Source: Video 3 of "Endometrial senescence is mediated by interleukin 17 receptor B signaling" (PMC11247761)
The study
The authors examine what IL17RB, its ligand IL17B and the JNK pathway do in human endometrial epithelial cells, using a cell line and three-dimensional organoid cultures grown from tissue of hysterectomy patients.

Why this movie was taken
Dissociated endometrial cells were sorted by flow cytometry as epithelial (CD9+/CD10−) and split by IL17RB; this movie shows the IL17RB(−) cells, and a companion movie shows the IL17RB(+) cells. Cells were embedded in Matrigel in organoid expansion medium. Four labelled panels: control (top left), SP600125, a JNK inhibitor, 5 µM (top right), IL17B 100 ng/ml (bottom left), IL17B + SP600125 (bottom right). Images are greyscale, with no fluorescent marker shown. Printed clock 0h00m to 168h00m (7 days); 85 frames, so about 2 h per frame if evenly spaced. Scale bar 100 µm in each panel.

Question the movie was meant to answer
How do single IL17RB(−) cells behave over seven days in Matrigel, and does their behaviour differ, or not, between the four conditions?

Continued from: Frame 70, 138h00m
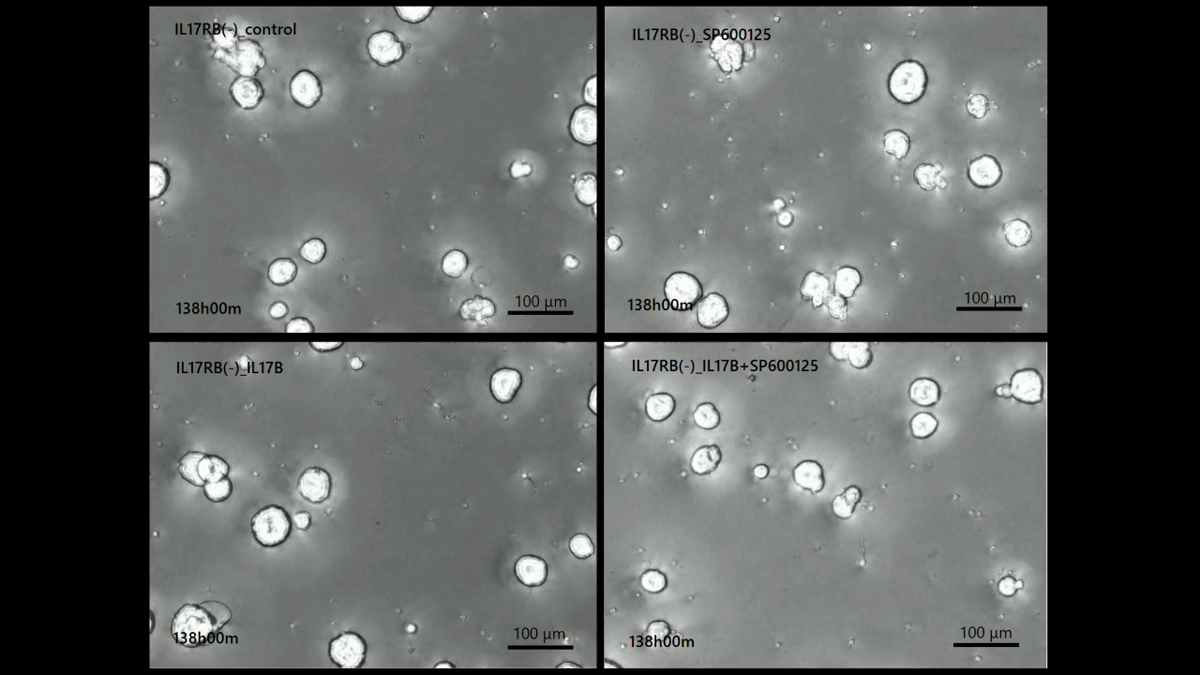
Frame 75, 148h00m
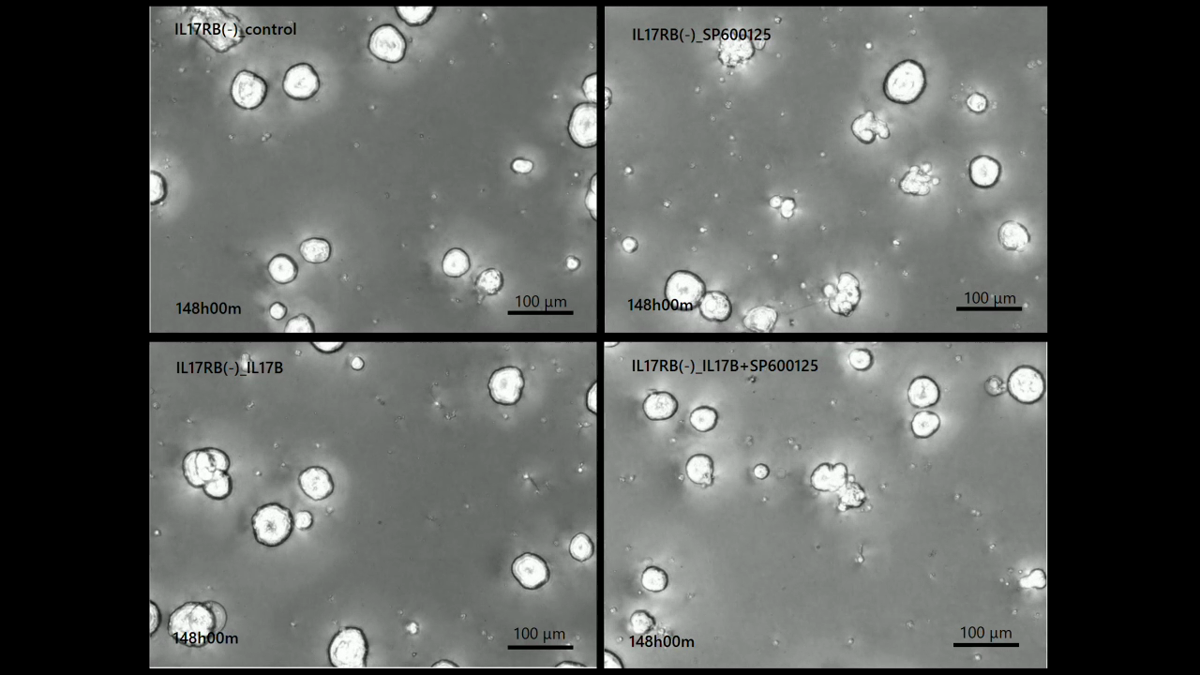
The clusters now follow one of two courses: smooth spheres that hold together, and loose groups that keep breaking up, migrating and re-joining. With SP600125, the three-lobed group splits from 140 h. One lobe crawls about 100 µm toward the large touching pair, while the other two merge into a lumpy mass with a small round cell at its side. This suggests weak adhesion between lobes and active traction, neither requiring full JNK activity. Nearby, two small bodies that have lain a few micrometres apart both turn two-lobed at 144 h, and by 148 h they are in contact. Division could explain the lobing, but the touching bodies are old neighbours that have met, not new daughters.

In the control, a cluster loosens into separate rounded lobes around 142 h, then by 148 h re-forms as a compact body of about 38 µm, roughly 40 µm away, leaving a little debris. With IL17B+SP600125, the bud seen earlier detaches as a granular body beside its rounded parent, and a newly lobed cluster meets a fragmenting neighbour.

IL17B clusters stay mostly intact. Ragged clusters look commonest with SP600125, but one field cannot establish a drug effect. No lumen is resolved.

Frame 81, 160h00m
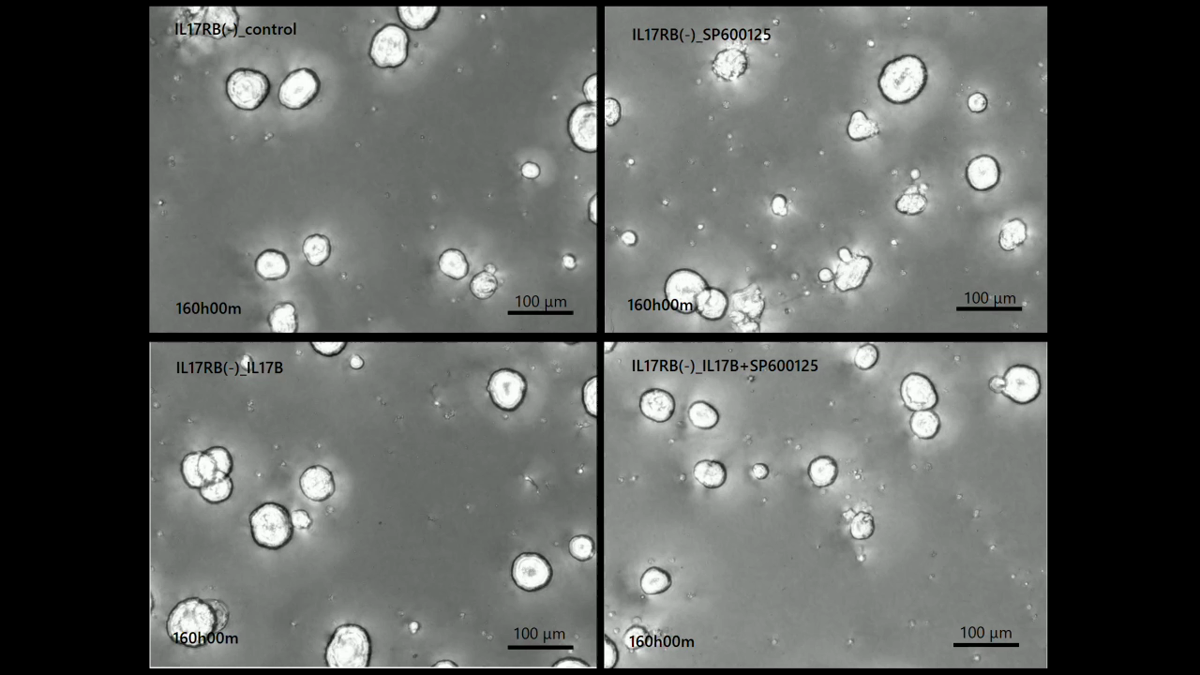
The two behaviours continue: smooth spheres hold together and enlarge slowly, the largest now about 65-70 µm, while loose groups cycle between dispersal and compaction.

With IL17B+SP600125, the lobed cluster parts from its fragmenting neighbour by 152 h, drops a few granules and rounds up. Cortical tension and renewed adhesion probably smooth it, at some cost in cells. The detached bud regains contact with its parent by 152 h, so that separation was not final.

With SP600125, the merged mass compacts by 152 h, then pushes out a round lobe. The lobe that crawled toward the pair spreads into an angular, ragged shape as if pulling on the matrix; a faint line behind it could be a stretched fibre or migration track. The two small touching neighbours stay joined until about 156 h and form a single body of about 25 µm by 160 h, so here contact does lead to fusion.

In control, a small sphere touches its larger neighbour at 150–152 h and is drawn into its outline by 160 h, and the re-formed cluster spreads and rounds again. IL17B clusters stay mostly stable; the pale sphere there crumples, supporting a dying cell. No lumen is resolved.

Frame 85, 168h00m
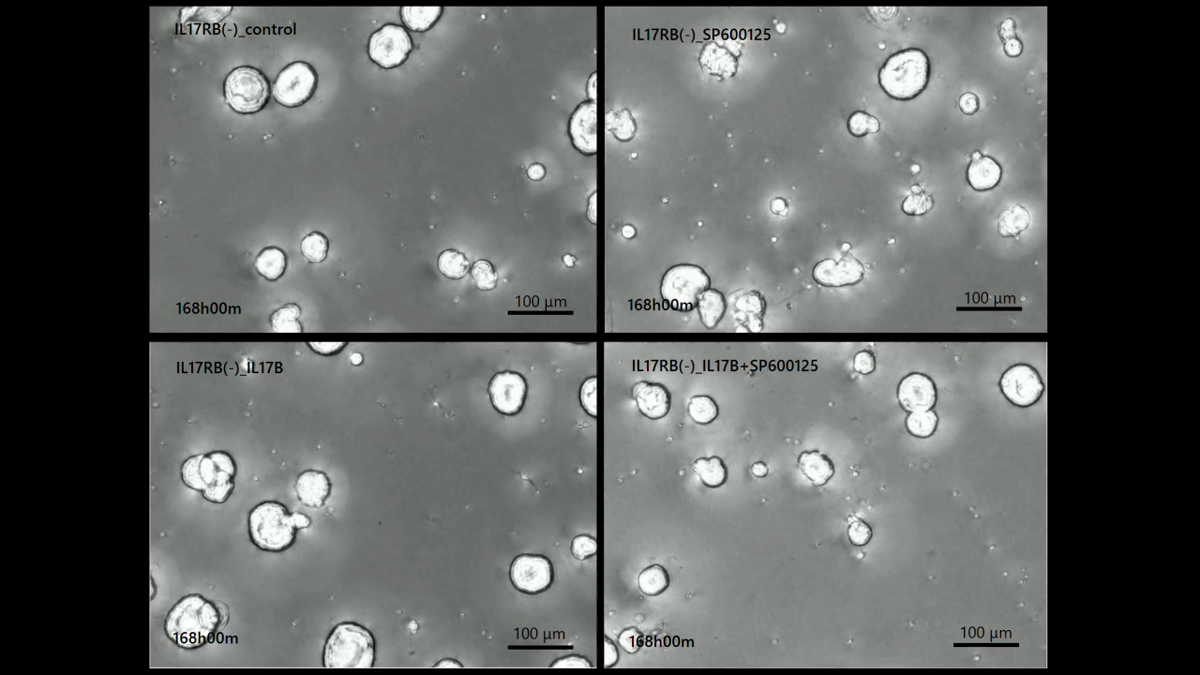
By day 7, the surviving IL17RB(−) cells form compact, still-growing clusters in all four conditions. The largest are about 75–80 µm across with SP600125, with IL17B and, cut by the field edge, in the control, and about 60–65 µm with both agents. One IL17B sphere, traceable back to a single cell about 10 µm across, enlarged through day 6 by more than a hundredfold in volume with no visible fusion, so one cell can build a cluster by proliferation alone.

Adhesion dominates this interval. With SP600125, the lumpy mass absorbs the small round body at its side between 164 and 166 h, then smooths into a bean shape, so fusion, probably driven by cadherin-type adhesion and cortical tension, does not need full JNK activity.

With IL17B+SP600125, a bud shrinks against its parent sphere and by 168 h no longer projects. A small round outline inside the parent's margin may be the bud taken in, or merely overlapping it. With IL17B, a large sphere joins its small neighbour while another turns bumpy.

One control sphere widens from about 55 to 64 µm and shows concentric inner outlines, possibly an early lumen or layered cells, but optics could produce them. IL17RB(−) cells thus grow, move and merge without a clear treatment difference, consistent with little IL17B response; one field per condition cannot exclude subtle effects.

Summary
Isolated endometrial epithelial cells must survive the loss of neighbours and matrix, then divide while adhering to one another, to build a gland-like cluster in Matrigel. At 0 h the cells are single or in small groups, about 10–15 µm across. By 22–44 h a minority enlarges, including a few cells that first looked swollen or dull, while most stay small or shrink, probably dying or quiescent. By 66 h many survivors are 30–35 µm and some are lobed. Spheres that can be followed roughly double in volume each day until about 88 h and more slowly afterwards; one grows more than a hundredfold from a single cell without visible fusion, which means sustained proliferation. Some clusters also travel, occasionally before 66 h and often after 80 h; by 112–138 h some meet, loosen, shed granules and re-compact, probably through shifting adhesion, cortical tension and traction on the matrix. Smooth spheres keep enlarging, while looser groups lose and regain cohesion. By 168 h the largest bodies are about 75–80 µm with SP600125, with IL17B and in control (there cut by the field edge), and about 60–65 µm with both agents. No lumen is certain.

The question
Single IL17RB(−) cells are not inert: a minority grows into compact, sometimes motile clusters over seven days, shown clearly by 0, 66, 118 and 168 h. From about 50–70 starting bodies per field, 9–14 clusters wider than 30 µm are present at the end (control 10, SP600125 14, IL17B 9, both 9), although fusion and movement across the field edge blur any yield. All four conditions support growth, so neither added IL17B nor full JNK activity is needed, assuming the inhibitor stayed active. IL17B gives no obvious gain over control, as expected if the receptor stays absent. Small differences at 138–168 h, more ragged clusters with SP600125 and somewhat smaller ones with both agents, cannot be told from field-to-field variation. The movie therefore answers the first part clearly and the comparison only partly. On its own it cannot compare these cells with IL17RB(+) cells; the companion movie's IL17RB(+) fields end with only 2–6 such clusters from about 37–55 bodies, so lacking surface IL17RB brings no visible disadvantage here, though single fields prove little.

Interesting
Clusters disperse, migrate and re-form. In the control, a ragged cluster reaches a touching pair at 112 h, apparently joins one member, re-forms by 128 h and leaves by 138 h. Some organoids therefore grow from one cell, while others are neither clonal nor fixed in membership. I am confident of the movement, less so of its mechanism. In chick intestinal organoids, a ROCK inhibitor blocked fusion but not migration (PMC6514079), so the same drug would be a useful test here; mixing two fluorescently labelled populations would test clonality.

Ragged or granular clusters look commonest with SP600125 at 168 h. JNK inhibition, or an off-target kinase, could weaken cohesion or survival independently of IL17RB. Confidence is low. Blinded scoring of replicate wells with vehicle controls, a second JNK inhibitor or JNK knockdown, and E-cadherin and cleaved caspase-3 staining would test this.

One control sphere shows concentric inner outlines at 168 h while it swells. This could be an early lumen or layered cells, but optics may produce it, so confidence is low. Confocal sections stained for actin, ZO-1 and nuclei would decide; IL17RB staining could also show whether the cells regain the receptor.

The control's pale sac collapsed at 70–72 h, just as all four fields jumped together, so handling or fresh medium, not the cells, may have burst it.

